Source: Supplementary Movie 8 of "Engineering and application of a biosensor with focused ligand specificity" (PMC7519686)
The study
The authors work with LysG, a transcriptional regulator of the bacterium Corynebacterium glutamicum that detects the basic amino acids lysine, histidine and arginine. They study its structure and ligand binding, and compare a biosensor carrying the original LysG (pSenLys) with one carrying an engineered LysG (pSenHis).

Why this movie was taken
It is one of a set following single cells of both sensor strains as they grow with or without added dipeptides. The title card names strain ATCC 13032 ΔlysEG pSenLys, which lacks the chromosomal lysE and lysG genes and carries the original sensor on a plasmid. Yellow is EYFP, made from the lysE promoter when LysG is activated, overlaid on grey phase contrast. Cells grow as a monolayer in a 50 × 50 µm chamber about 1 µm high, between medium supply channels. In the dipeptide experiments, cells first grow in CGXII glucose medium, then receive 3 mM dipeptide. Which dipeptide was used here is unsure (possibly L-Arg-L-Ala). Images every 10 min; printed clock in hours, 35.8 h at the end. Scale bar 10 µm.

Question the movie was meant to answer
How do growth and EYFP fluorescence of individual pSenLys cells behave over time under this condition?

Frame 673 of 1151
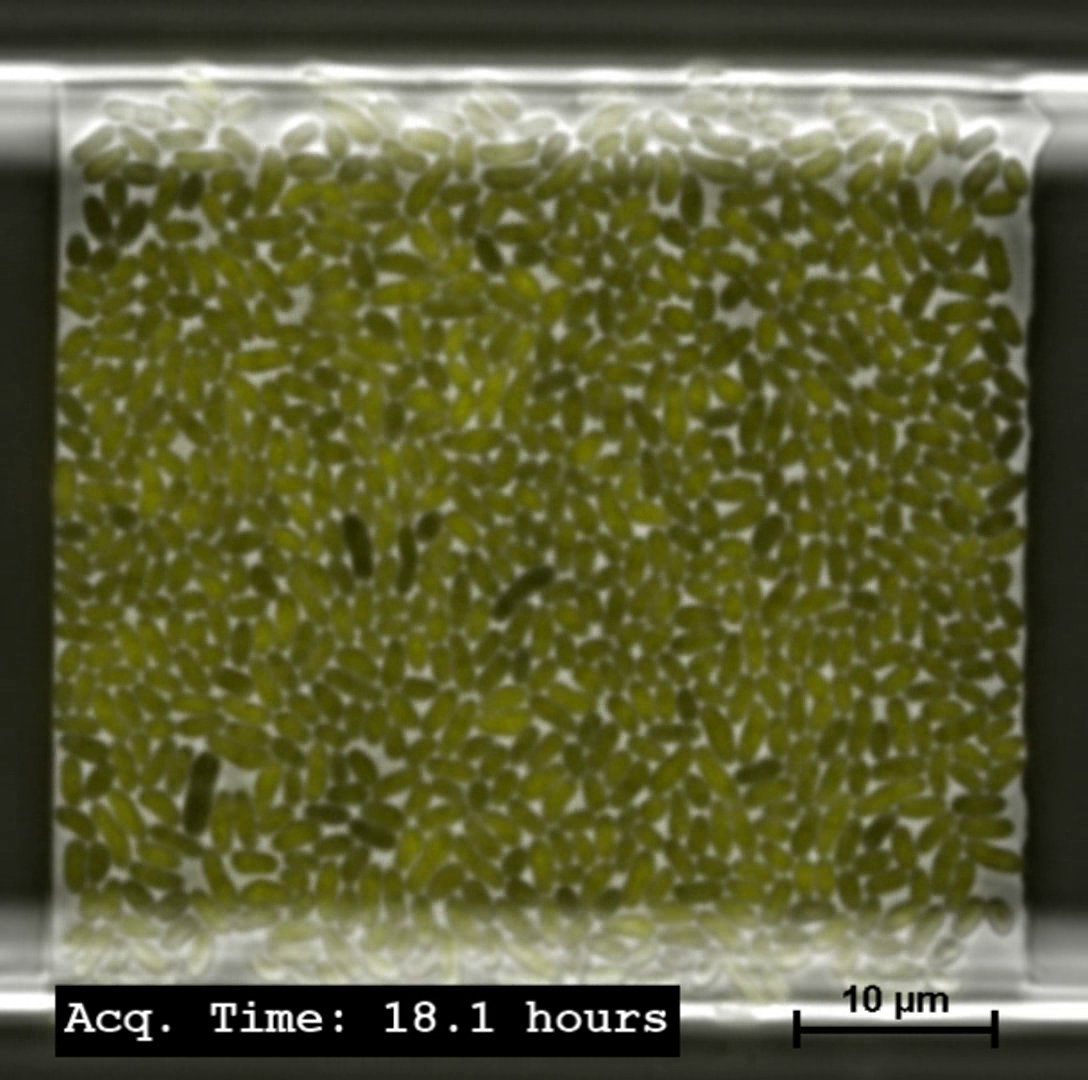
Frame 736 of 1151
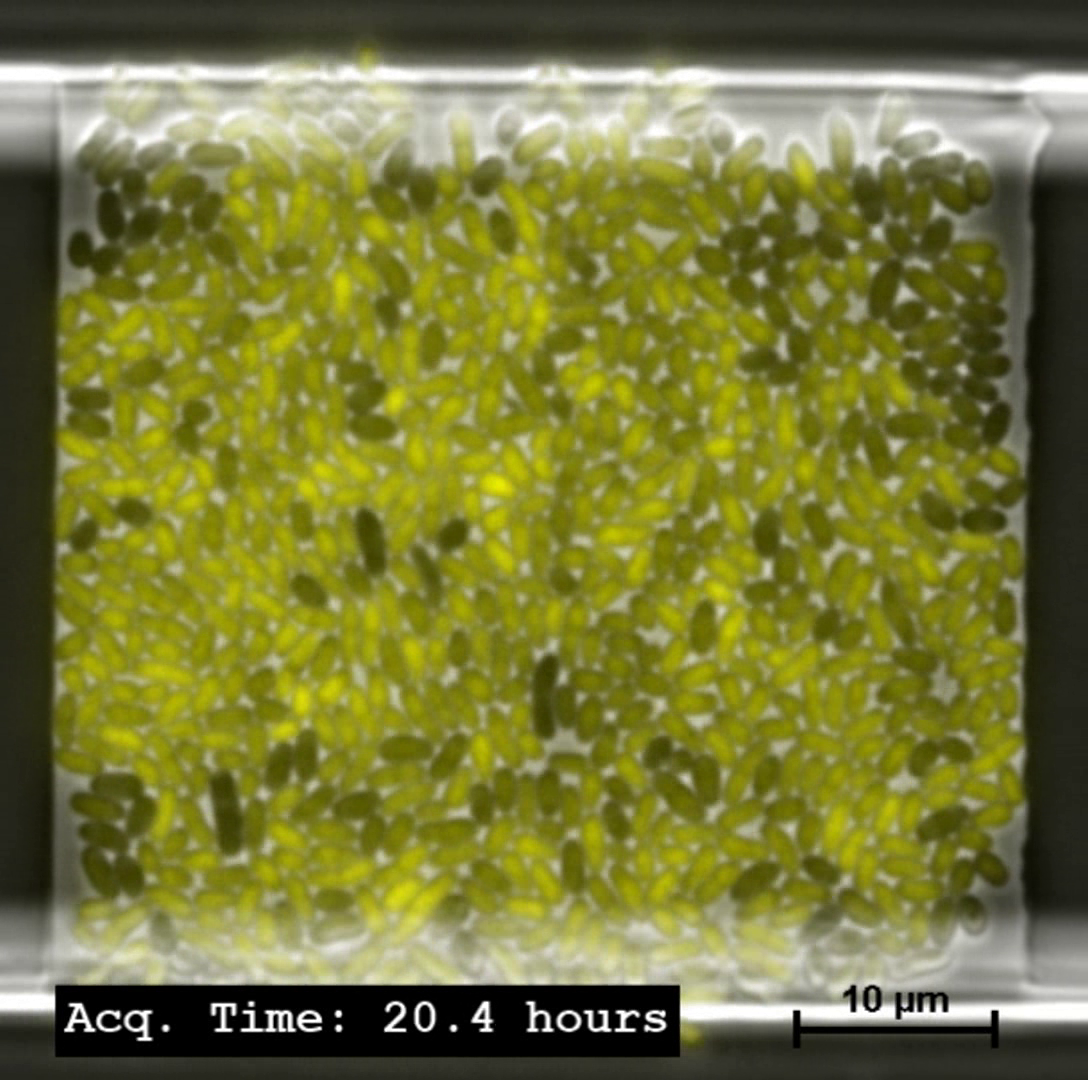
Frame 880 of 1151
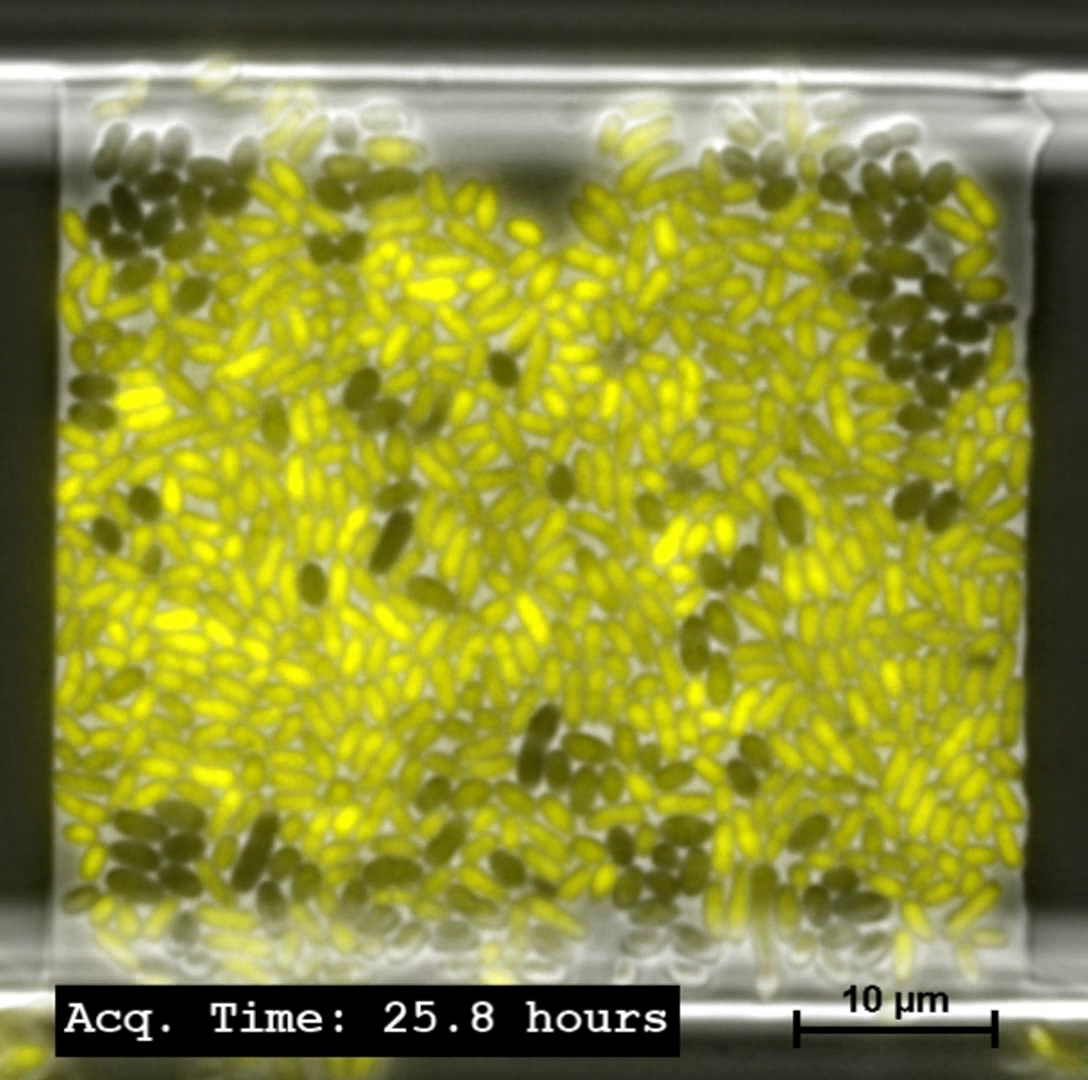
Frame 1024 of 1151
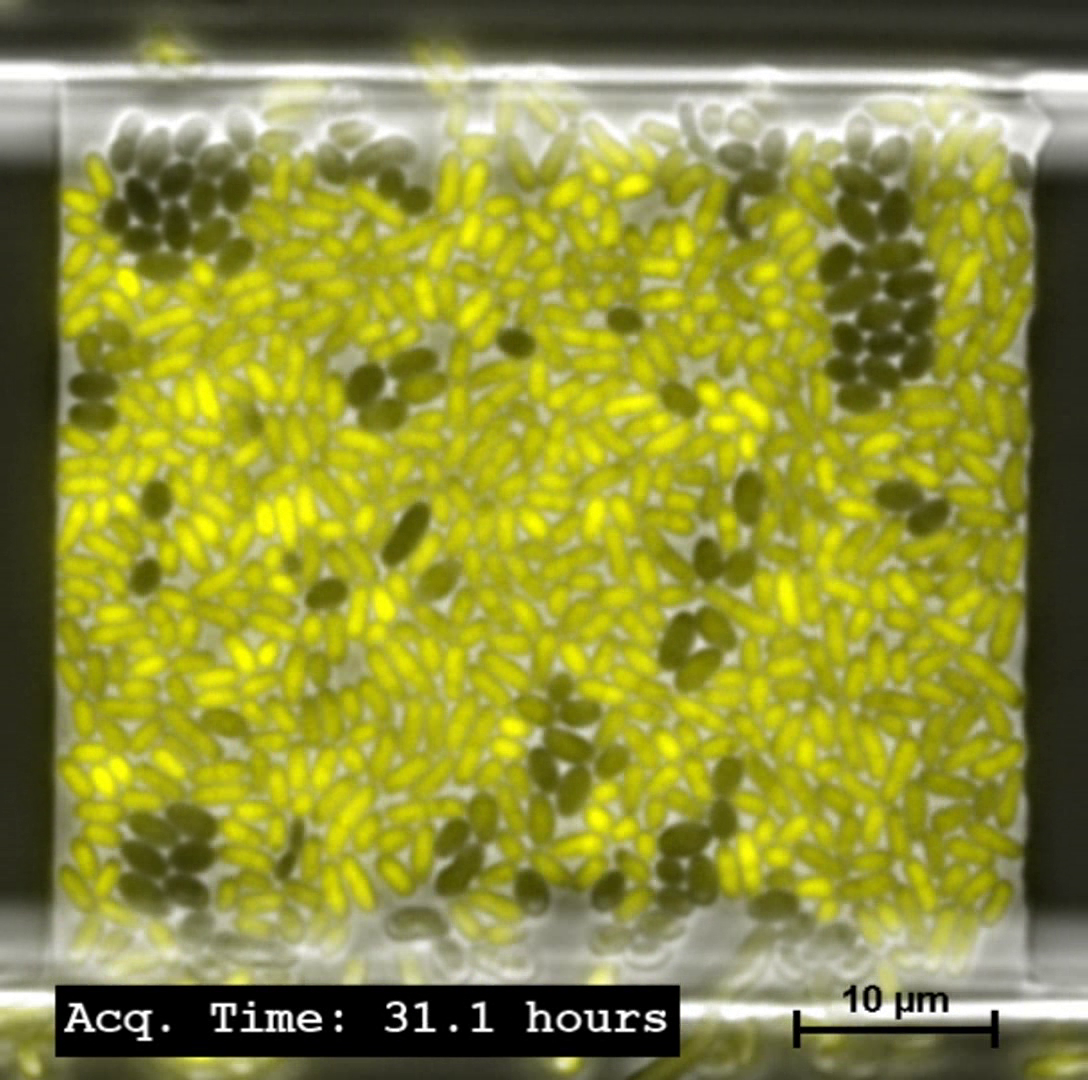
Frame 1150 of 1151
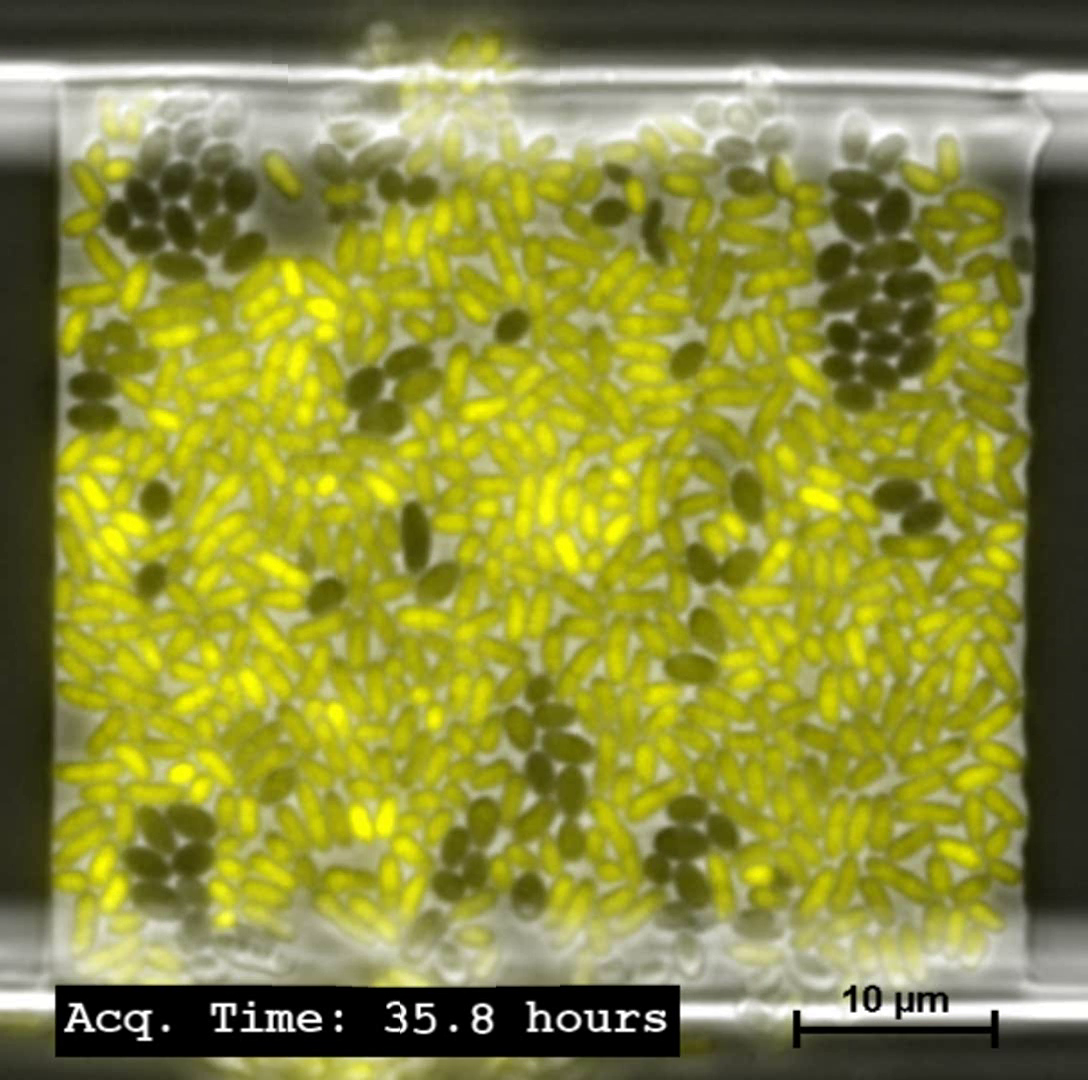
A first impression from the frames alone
One clonal monolayer splits into growing reporter-bright cells and swollen, non-dividing dim cells. A near-uniform early response divides into two lasting states by about 20 h. Dim cells do not visibly divide or recover over about 15 h, while neighbours touching them do. All cells lack LysE, so exporter presence cannot explain who survives. Sensor brightness is therefore inverted relative to probable toxicity: the cells presumed most overloaded look least lysine-rich. A lysine screen based on EYFP could miss the most loaded cells. The high load in dim cells is inferred, not measured.

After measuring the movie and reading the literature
Some bacteria swell and stay dim under lysine peptide
After a lysine dipeptide is given to bacteria lacking their lysine exporter, roughly one cell in ten becomes swollen, and most of these stay dim in the lysine sensor for hours without visible division; similar swelling occurs in a strain whose sensor barely responds to lysine, but whether the dim cells hold more or less lysine was not measured.

What could not be tested comes first: nobody measured lysine, viability, reversibility or plasmid content in single cells, and I tracked persistence only in this movie. All 40 tool calls are used.

The strain lacks its lysine exporter and receives Lys-Ala. EYFP first rises in one unimodal population. By about 20 h narrow bright rods sit beside oval dim cells. The dim cells number 54 of 754 at frame 887 and 60 of 684 at frame 1149, about 1.25 um wide against 0.9 um. Wide cells go from 3 of 815 before the response to 84 of 692 at frame 805. Of 43 dim-wide cells at frame 905, 29 were followed past frame 1100, and the five shown do not divide. No long track recovered brightness, but that linker would have broken at a sudden recovery or division, and most earlier dim cells were lost. Width and dimness overlap without coinciding: 38 cells were both at frame 1121, of 62 wide and 48 dim.

The useful comparison is pSenHis, whose regulator scarcely answers lysine. Under Lys-Ala it shows 60 of 581 to 84 of 605 round swollen cells, with almost no EYFP. Arg-Ala gives more in both strains. His-Ala, equally bright, gives 0-6 per 635-660 cells. Ala-Ala is a weaker control, since the detector flags 11-40 cells there, mostly fragments and merged outlines by eye. So swelling follows the lysine or arginine peptide and not reporter output. Against a general rule of lasting dimness, wide cells in Arg-Ala are nearly as bright as the rest by the end.

Why the cells are dim is less settled. Their summed EYFP is near that of bright cells, as dilution by swelling would give. Yet early tracks still gained EYFP while swelling, and the late fall exceeds the gain in area. Slowed accumulation fits better than an abrupt stop. Only four backward tracks reach 16.3 h, so which change comes first is unknown. The excess beside the supply channels could be dose or trapping by flow.

The first reader's observation stands, except 'clonal'. 'Brightness inverted relative to lysine load' is untested; low EYFP in a swollen cell simply need not mean low lysine.

The paper has part of this. Fig. 3 shows the dim cells and a low shoulder, while the text says homogeneous but broader; Supplementary Fig. 3 shows two peaks for Arg-Ala, linked in the text to growth. Non-growing, non-fluorescent sensor cells are known, and the original screen gated for active cells. It is a new case of a known kind, from one chamber per condition.

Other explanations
1) Dim cells receive less lysine (poor uptake or hydrolysis). They swell only under Lys/Arg peptides, which argues against, but not excluded. About 0.15.
2) Plasmid loss or sensor change. Dim cells stay at about 40-95 units against 7 background and swelling recurs with a second plasmid; copy number not measured. About 0.05.
3) Already slow before the switch. Wide cells were 3/815 before and one long dim cell is visible; hidden slow growth is possible since backward tracking reaches only 4 cells. About 0.1.
4) Dead or leaky cells: an end state not separable from arrest here. The late decline 82 to 68 (n=29) would fit slow leakage or turnover.
5) Trapping by flow: non-growing cells collect in corners while others are flushed out. Likely contributes to late clusters and to the edge excess; it cannot make cells swell.
6) Focus, scaling or saturation artefact: rejected for the contrast itself; slight saturation compresses only the bright end.
7) EYFP burden or light damage: against, since swelling appears in nearly dark pSenHis Lys-Ala and in 0 of 1 bright His-Ala movie.

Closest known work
Nearest is the source itself, PMC7519686 (opened): pictures the dim cells under Lys-Ala and proposes a growth effect for Arg-Ala. Left as new: measured swelling with dimness under Lys-Ala, its persistence in 29 of 43 cells, and swelling in the pSenHis Lys-Ala movie.
PMC3895001 (opened): L-valine sensor in C. glutamicum; non-fluorescent, non-growing cells called dead or dormant, also leaky and lysing cells. Same kind of state; differs in having no dipeptide and no exporter deletion.
PMC3446293 (opened): original pSenLys; a far-red Crimson marker gated metabolically active cells, so the screening caveat is already handled in practice.
PMC11281339 (opened): review stating that loss of LysE lets lysine reach growth-inhibiting levels in mycobacteria.
PMC4608589 (opened): nothing relevant found.
PMC4299493 (not opened): E. coli growth bistability, general kind only.

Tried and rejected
First segmentations merged the cell sheet, fixed in a check. Width alone gives false hits: 42/599 in His-Ala before the peptide (frame 505) and 53/763 in Ala-Ala at frame 634, not inspected one by one; a roundness and solidity filter reduced but did not remove them. My first version said synthesis halted and swelling diluted EYFP; the rising summed signal in early tracks does not support an abrupt halt, so this was narrowed. It also understated that the linker could not have recorded an abrupt recovery or a division. The late Arg-Ala loss of contrast was missing and is now given. No tool calls remained, so tracking in pSenHis Lys-Ala and a linker that allows division were not run.

